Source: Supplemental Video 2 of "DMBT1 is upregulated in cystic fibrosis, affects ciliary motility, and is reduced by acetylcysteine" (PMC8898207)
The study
The authors examine DMBT1, a secreted scavenger receptor cysteine-rich protein of the airways with roles in innate immunity and inflammation, in relation to cystic fibrosis. They use patient lung tissue, a mouse model, a cell line treated with acetylcysteine, and ciliated airway cells.

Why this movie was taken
Respiratory epithelial cells were collected with nasal swabs from healthy human volunteers and released into cell culture medium. Two swabs were taken per volunteer: one sample received human recombinant DMBT1 (hrDMBT1, 0.5 µg/ml final), the other PBS as control. This movie is the hrDMBT1 sample; the control is a separate movie. It is a single grey-scale panel of phase contrast microscopy, with no fluorescent marker; contrast comes from the cells and particles themselves. The time after adding hrDMBT1, frame interval, playback speed and scale are not stated, and no clock or scale bar is visible in the frames supplied. Many frames are repeats (about 101 distinct of 254).

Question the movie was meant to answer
How do the cilia of human respiratory epithelial cells move in the presence of hrDMBT1?

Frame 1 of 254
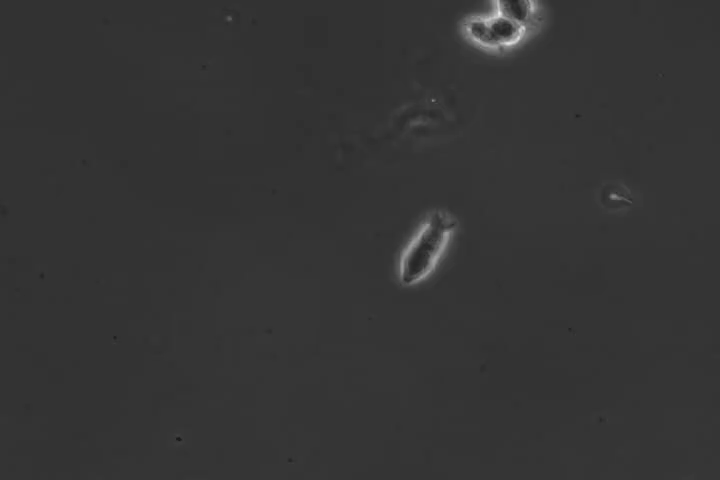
The central cell is a single ciliated columnar cell from the nasal lining, freed from its neighbours by the swab. It keeps its polarity: the body tapers toward what was probably its basal, anchored end, and the opposite, apical end carries short projections that fan out beyond the cell body, most likely its cilia.

In intact airway epithelium, each such cell bears a couple of hundred motile cilia. Dynein motors use ATP to slide the microtubule doublets of each axoneme, and the resulting bending, typically around ten beats per second, coordinates into waves that carry mucus toward the throat. Without anchorage, the same force can rock, spin or propel the cell itself, so body movement may become a second readout of beating.

The experiment asks how these cilia move with hrDMBT1 present, a mucosal protein known to bind microbes and other ligands. It could act on the cilia directly, or bind and clump material around them.

For now, the cell's sharp outline and elongated shape suggest it is largely intact. The projections appear as separate, diverging tufts, which could be cilia caught at different beat phases or stuck together; one still cannot distinguish beating from arrest. A compact cell cluster nearby has no clearly resolved cilia.

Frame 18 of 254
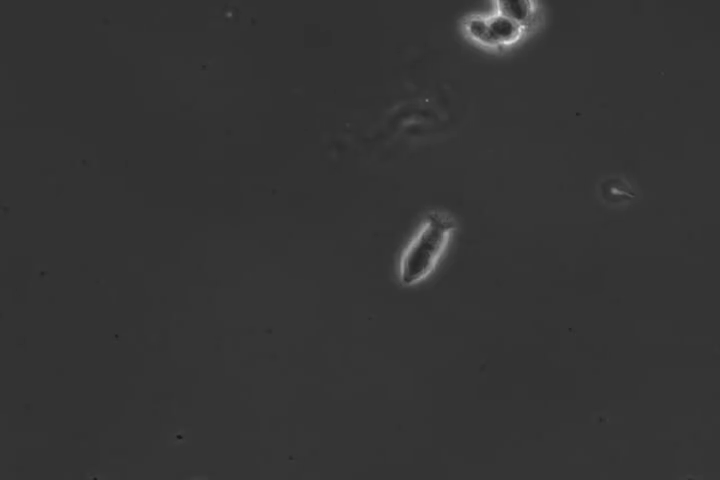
The central cell's cilia are beating, which settles the earlier doubt about arrest. The strand at the right edge of the apex swings smoothly down toward the cell's shoulder, reaches its lowest lean near frame 10 and has begun to lift again by frame 18, while finer strands separate in the rest of the tuft. The movement runs on from frame to frame, so this looks like part of one stroke. The cell body holds its position and outline, so the cilia bend on a stationary cell and are not simply carried along by it. Dynein is therefore probably still driving axonemal bending in the presence of hrDMBT1, and the cilia are not all bound into one rigid clump. The stroke can be followed, but without a frame interval it cannot be turned into beats per second.

The body's stillness suggests that it adheres to the substrate, or that its ciliary forces largely cancel. Suspended material drifts to one side beyond the ciliated end and upward beside the cell. Ciliary pumping could cause this, but bulk flow at different depths is equally possible. The neighbouring cluster barely shifts.

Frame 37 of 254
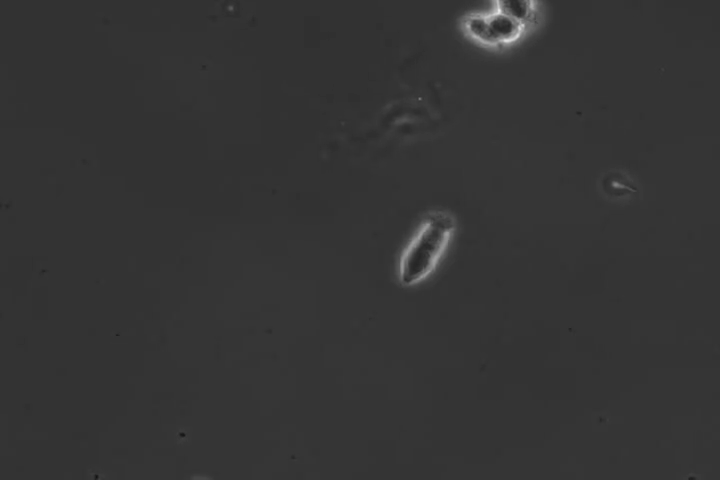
The central cell's cilia keep beating, and the strand at the right edge completes its upward return. It is raised by about frame 24, stays up for some ten frames, and is starting back down at the end. While raised it lies close to the rest of the tuft, so the separate strands merge into a rounded, mottled cap. The cap is therefore probably one phase of the stroke, with many cilia overlapping, and does not show that hrDMBT1 has gathered the cilia together. The body remains fixed and sharply outlined, so dynein's work goes into bending cilia and moving fluid, without displacing the cell.

Suspended material moves leftward beyond the ciliated tip and upward on the cell's right, while particles well below and to the left drift up as well as right. Fluid rising on both sides of the cell is not a simple closed loop around it, so bulk currents or cilia outside the view probably contribute to any flow this cell drives. Some specks stay still, probably attached to the substrate or lying on the optics.

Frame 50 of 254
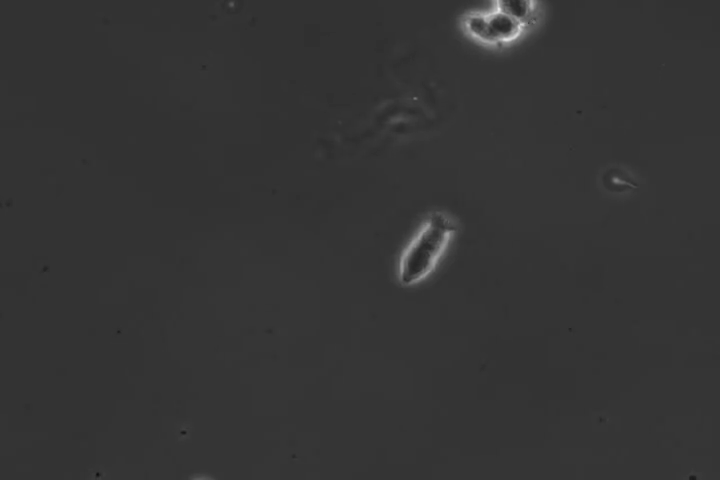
The central cell's cilia make their next downward swing. The strand at the right edge of the apex bends steadily outward and is about as low at frame 50 as it was near frame 10, which gives a first estimate of one cycle in roughly 40 frames. The rest of the fringe keeps shifting in texture. The rounded cap was therefore a passing stage of the stroke, not cilia permanently gathered together. The smooth sweep makes it unlikely that these cilia are rigidly stuck or dead after the swab, although they could still move as a loose bundle, and nothing here ties the lean itself to hrDMBT1.

The body stays fixed, so it is probably adherent. Material beyond the ciliated tip again drifts leftward and the tailed object beside the cell moves upward, which could reflect ciliary pumping. Particles far to the left, however, rise at least as much as they move right, where a closed loop around this cell should carry some of them downward. Other ciliated cells or bulk currents probably contribute.

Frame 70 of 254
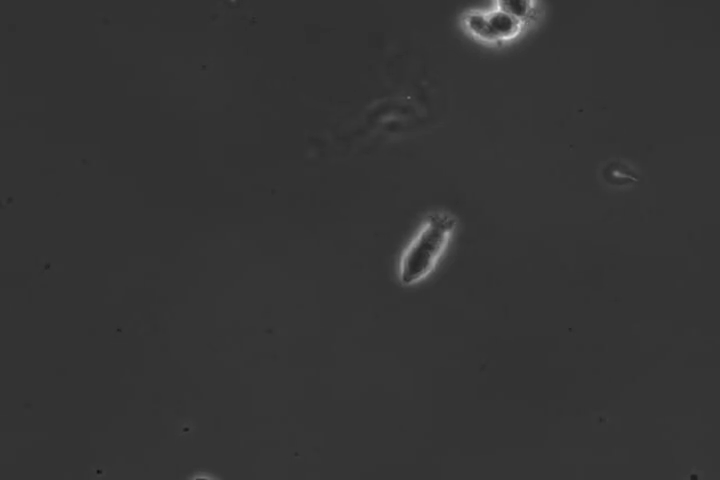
The central cell's cilia are on the return part of their cycle. The strand at the right edge of the apex juts sideways at first, lifts through about 20 degrees, and is raised by the end, when the apex forms an open fan of several short strands. This second rise resembles the first one, so these cilia are probably cycling regularly, with dynein active across much of the tuft. The separate strands argue against wholesale clumping by hrDMBT1, though small bundles or an altered beat frequency or stroke cannot be excluded from this cell alone.

The body stays in place, so ciliary force is still not propelling the cell. Material beyond the tip continues leftward, while the tailed object on one side and particles far on the other both rise, the tailed object more. This shared upward drift favours a bulk current, or pumping by other cells, added to any flow from this one.

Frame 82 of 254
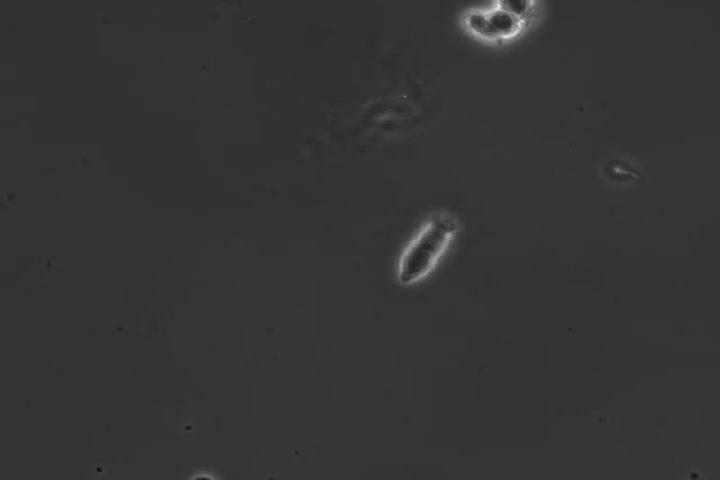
The central cell's cilia finish a raised phase and swing down again. The open fan narrows into a compact, mottled cap while the right-edge strand is still raised; from about frame 77 that strand drops through roughly 20 degrees in a few frames, so the interval ends with a denser lobe leaning outward. This is the briskest sweep so far. Fan, cap and lean now appear in a recurring order, so they are probably phases of one stroke and not a lasting response to hrDMBT1. A faster downward than upward swing would suit a power stroke toward that side, but one brisk sweep cannot establish it, and material beyond the tip travels the other way.

The body shifts by under one percent of its length during the sweep, perhaps recoil of an otherwise adherent cell. Material beyond the ciliated tip moves leftward and slightly up, about twice as far as the distant particles, which creep up and right. Pumping near the cilia on top of a slow background current would fit, although the out-of-focus material probably lies at another depth.

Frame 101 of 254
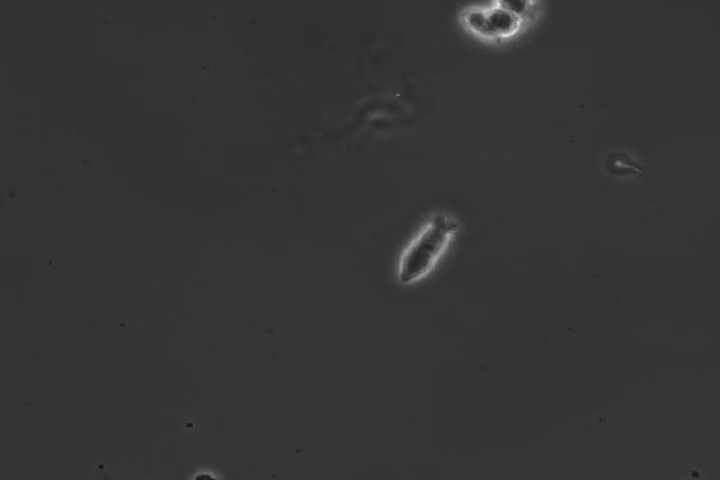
The central cell's cilia pass through the lowest point of their swing. The right-edge lobe loosens into a fuzzy fringe and lies most sideways near frame 92, about 40 frames after the previous low, and it is just starting to lift at the end. With that strand down, the tuft splits into an upright group and a short sideways one. This recalls the fork at the start, so the cilia are revisiting the same arrangements at a steady pace, with no sign of becoming progressively bound or stilled with hrDMBT1 present. The upright group moves less than the right edge; those cilia may beat partly along the line of sight, have a smaller stroke, or have been damaged by the swab.

The body stays anchored. Particles far to the left and a speck on the right rise slightly with a small rightward component; the tailed object rises at least twice as far, and the material beyond the ciliated tip moves left farther still. The shared rise strengthens the case for a background current, with the leftward motion as the better candidate for local ciliary pumping, unless that material simply sits in a different layer of flow.

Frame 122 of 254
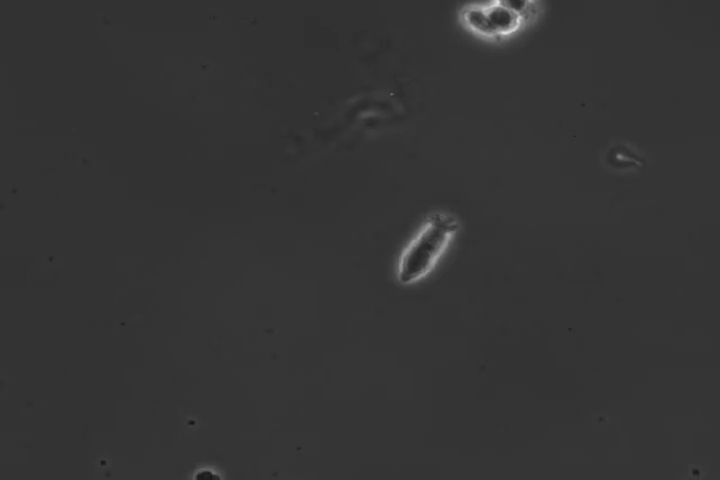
The central cell's cilia complete another up-and-down swing. The strand at the right edge lifts from its low position, is highest near frame 110, and bends back sideways by the end. The upright group, compact at first, splays into fine dots and short strands across the apex, probably tips or segments of individual cilia crossing the focal plane. Strands within the right half sweep roughly together, which fits coordinated neighbours or a loose bundle, while those toward the other edge move much less. The returning swing argues against arrest, and the fine separation again speaks against wholesale binding by hrDMBT1.

The anchored body hardly moves. Distant particles continue creeping up and slightly right, but the tailed object rises roughly twice as far, while material beyond the tip moves left. That gives some weight to local pumping, with fluid drawn up beside the cell and pushed across its apex over a background current, although differences in depth could also produce unequal speeds.

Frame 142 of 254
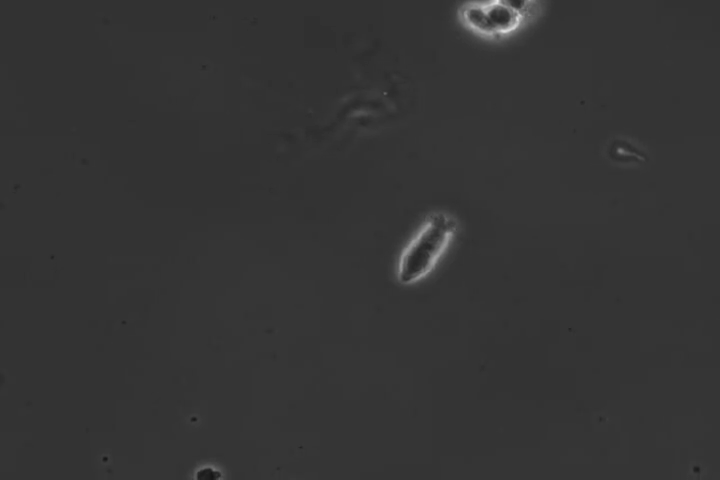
The central cell's cilia go through the low point of the swing and lift once more. The strand at the right edge is sideways-leaning at first, lowest near frame 129, and then rises through some 20 degrees as smaller pieces separate from it, so the tuft ends as a short fork with two raised arms. These cilia can therefore bend and part, which makes a permanently stuck bundle unlikely. The low comes about 37 frames after the previous one, close to the earlier cycles, so there is no progressive slowing with hrDMBT1 during the recording.

The body remains anchored. Material beyond the ciliated tip moves leftward as one piece, and a small speck near it moves the same way about three quarters as far. The tailed object rises about half as far again as the fastest distant particle at the far left, and more than twice as far as particles lower down. The rise therefore varies from place to place, which fits an uneven background current or layers at different depths, and the leftward flow remains the better candidate for local pumping.

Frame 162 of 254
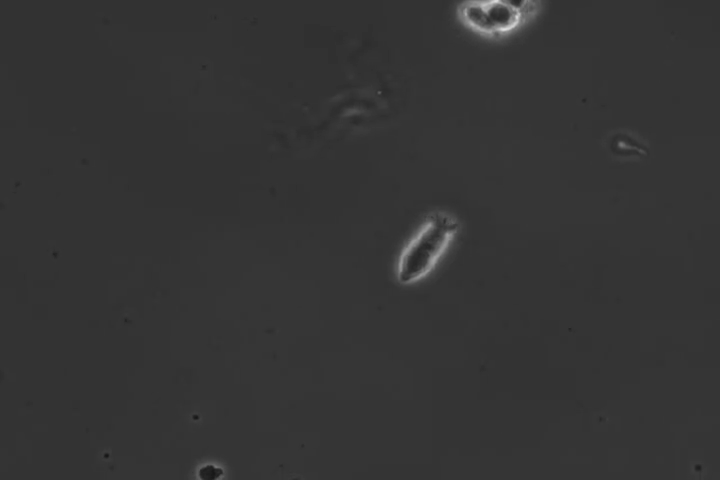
The central cell's cilia hold the raised phase and then swing down again. The short fork changes little up to about frame 155, with its right arm highest near 147. The arm then bends down over the following frames to lie sideways across the edge of the apex, while the remaining cilia show as thin, separate upright strands. The pause while raised, followed by a sweep, resembles earlier cycles and fits a coordinated group or loose bundle bending together. The separate strands again give no sign of progressive binding with hrDMBT1; slower or weaker beating than normal cannot be judged without a comparison.

The body stays anchored, while the small dark clump far below creeps right and up with nearby particles, so it is suspended in the background drift. Beyond the ciliated tip, the blurred material keeps its shape as it moves left, only slightly farther than the nearby speck. They may share one flow, at slightly different depths, and that flow could be driven by these cilia or by others.

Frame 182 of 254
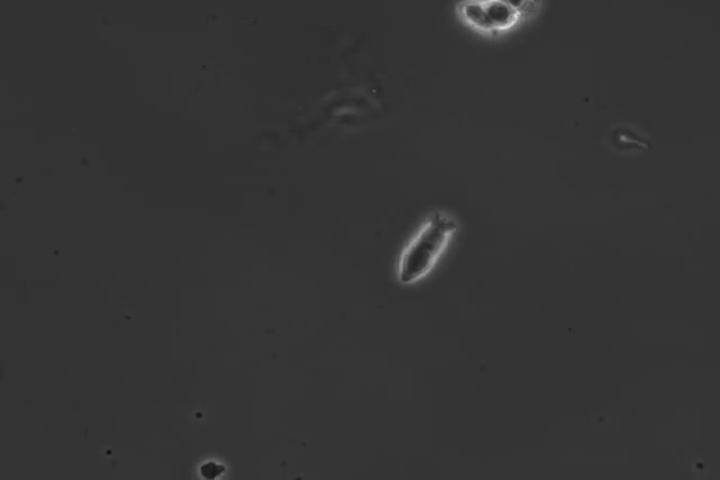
The central cell's cilia make another low-to-high swing. The sideways arm at the right edge is lowest near frame 169, opens into fine, diverging strands beside the thin upright ones, and then lifts back, so that the interval ends with an upright tuft and a denser, rising arm. The low again comes 40 frames after the last. Neighbouring cilia therefore beat together, separate and re-form their grouping within one cycle, with no sign of progressive binding, slowing or arrest in the presence of hrDMBT1. The beat frequency in real time stays hidden because the frame interval is unknown.

The body stays anchored. Beyond the ciliated tip, the bright part of the blurred material and its trailing end travel leftward equally, so it moves as one piece, while the nearby speck covers about two thirds of that distance. The two probably lie at different depths in a shared leftward flow. The tailed object rises clearly farther than the far-left particle, so the upward drift is also uneven and need not come from this cell.

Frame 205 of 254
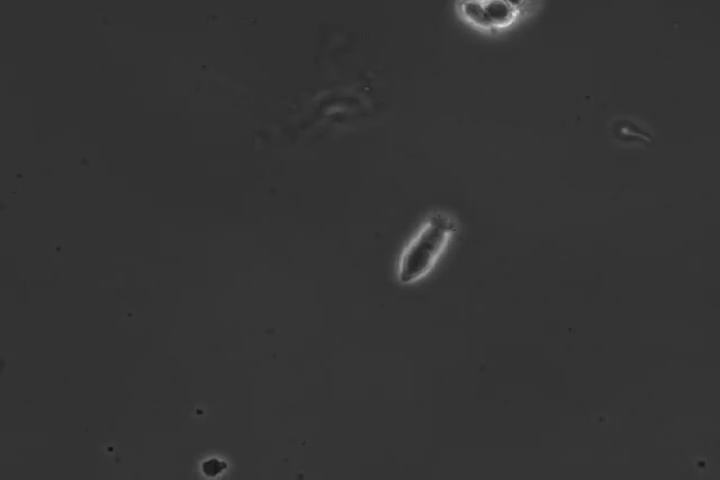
The central cell's cilia pass their raised phase and start down again. The arm at the right edge is highest near frame 188, where it merges with the upright tuft into a mottled fringe. Fine dots and short strands then shift across the apex, and by the end the arm is thin, in small pieces and bending outward. The fringe has followed a raised arm before, so it is probably a stage of the stroke in which many cilia overlap. That again fits a loose, reversible grouping rather than lasting binding by hrDMBT1.

The body stays anchored. The tailed object again rises well beyond the distant particles, but a small speck just beside it rises much less. Such unequal motion between neighbours probably reflects different depths, so the object's faster rise is poor evidence that this cell draws fluid upward. Beyond the ciliated tip, the blurred material and its nearby speck continue leftward by similar amounts, so a shared flow there, possibly driven by these cilia, remains plausible.

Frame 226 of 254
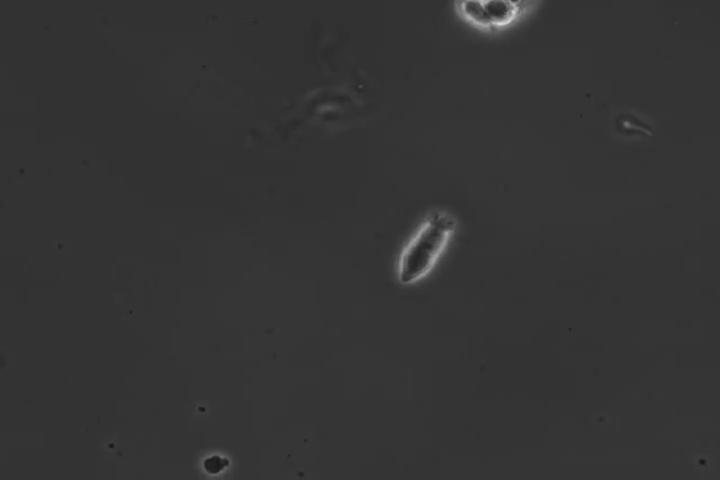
The central cell's cilia swing low and lift again. The mottled fringe resolves into an upright tuft with a sideways arm, lowest near frame 210, then opens into a fan of several short strands as the arm rises, and ends with upright strands beside a raised, denser patch at the right edge. This low comes about 40 frames after the previous one, so dynein is probably still bending the cilia at an unchanged pace, with no progressive binding or arrest with hrDMBT1.

The neighbouring cluster carries a fringe at its right edge, with fine streaks that change from frame to frame. It has flickered in a repeating way since early in the movie, about once every 33 frames, so these are probably beating cilia on a second cell, and this cluster may also be pumping fluid.

The central body stays anchored. The blurred material moves leftward about half as far again as the nearby speck, and the cluster lies close enough to be another driver. The tailed object rises farther than the far-left particle, so the upward drift again differs between places or depths.

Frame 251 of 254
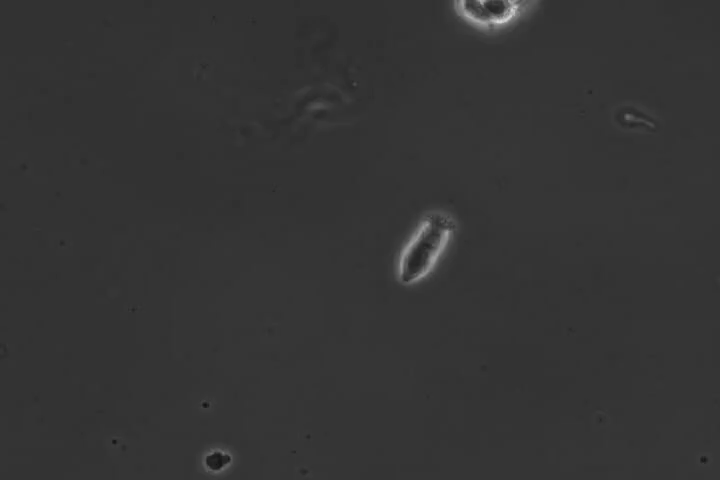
The central cell's cilia change more slowly as the movie nears its end. An upright strand stands beside the raised right-edge arm, which fades into a faint patch; the upright strand softens near frame 238 and is replaced by short separate strands that persist to frame 250. The downward swing of the arm, due by about now, is not clearly seen, because contrast at that edge has become too poor to follow it. That could be a missed or weaker stroke, cilia leaving the focal plane, or loss of detail in the compressed file. The sudden fine dots at frame 251 appear over the whole picture at once, where the file renews its image, and are not a ciliary movement.

The central body stays anchored. The fringe of the neighbouring cluster becomes hazier as the cluster keeps drifting upward out of view. Beyond the ciliated tip, the blurred material again moves left farther than its nearby speck, and the tailed object outpaces the distant particles. Depth differences still obscure how much flow these cilia drive, although the leftward stream remains the best candidate for ciliary pumping.

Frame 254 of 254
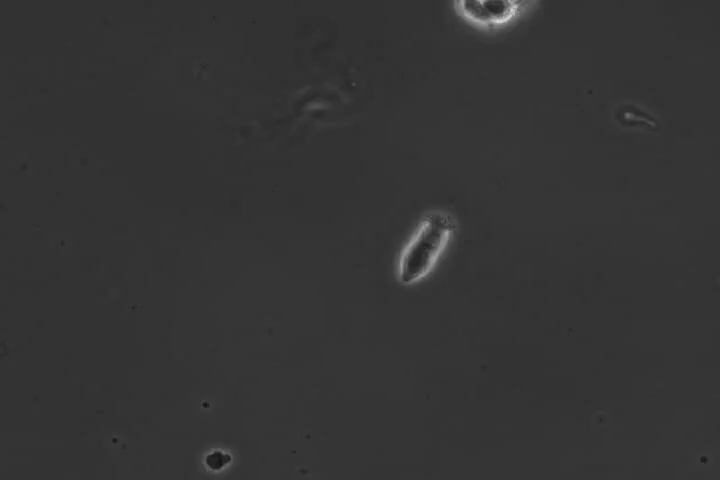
The central cell shows no change over these last few frames, which are nearly identical to one another. Its cilia keep the same arrangement, and the dots across the apex come from the renewal of the compressed image at frame 251, so they cannot be read as cilia. So short a stillness, less than a tenth of the earlier cycle, is not evidence that the cilia have stopped. The body stays anchored, and the suspended material beyond the ciliated tip barely shifts, so this interval adds nothing about how much flow the cilia drive.

The movie therefore ends without showing the next swing. In this one cell, ciliary movement continued through about six low points with hrDMBT1 present, without lasting clumping or visible arrest. Beats per second cannot be given without the frame timing, and whether hrDMBT1 changes the beat has to be judged against the PBS control and more cells.

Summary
A ciliated airway cell moves fluid when dynein, powered by ATP, bends the axonemes of its many apical cilia. Here one isolated, polarised nasal cell beat slowly and regularly in the file's time, on a body that shifted by only about 2% of its length and was probably adherent. The cilia at the right edge of the apex swung through some 20 degrees, lowest near frames 10, 50, 92, 129, 169 and 210, so one cycle took about 40 frames. The fork (arm low), fan and mottled cap (arm raised) are stages of this swing. The last return, due near frame 250, was not clearly seen, and fine dots from frame 251 are an image renewal in the file.

Suspended material beyond the ciliated tip moved steadily leftward by about one and a half cell lengths, while distant particles drifted up and right. Local pumping on a background current could explain this, as could layers of flow at different depths. The neighbouring cluster rises by about a third of a cell length, so it is loosely held or suspended, and a fringe on it flickers about every 33 frames, probably beating cilia. Only frame numbers are available as times.

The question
With hrDMBT1 present the cilia keep moving, in a smooth, repeating swing whose pace is steady from frame 10 to 210. Strands separate in every cycle, so I saw no lasting clumping, progressive binding or arrest. In the PBS control movie, cilia on a cell group repeat about every 10 and 17 frames in different parts, against about 33 and 40 frames here. If both files were recorded and played alike, beating with hrDMBT1 is two to four times slower. That is a suggestive difference, not proof: timing is not stated, each movie is a single field, the cells differ in grouping and perhaps health, and a fast beat sampled too rarely could look slow. Beats per second cannot be given; healthy nasal cilia at room temperature average about 12 Hz (PMC8305583). Known frame rates and many cells per volunteer are needed.

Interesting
1. The downward swing near frames 77–82 was the briskest, and strands in the right half move roughly together while the other edge moves little. This could be a coordinated stroke seen obliquely, a loose bundle, or swab damage to one side. I am confident of the recurring swing, unsure of the cause. High-speed imaging with and without hrDMBT1, plus labelled hrDMBT1, would test this.

2. Blurred material beyond the tip moves left as one piece, about a quarter farther than its nearby speck, across the drift of distant particles. It could be mucus or debris carried by ciliary flow, from this cell or the cluster. I am confident of the motion, not of its source or identity. Tracer beads at known depths, mucin staining and reversible ciliary arrest would separate these.

3. The tailed object rises about three times as far as a small speck in the same region over the movie. It may lie in a faster layer, or be a motile cell or fragment; I favour passive drift, with low confidence. Focus stacks and high-speed imaging of its tail would tell.

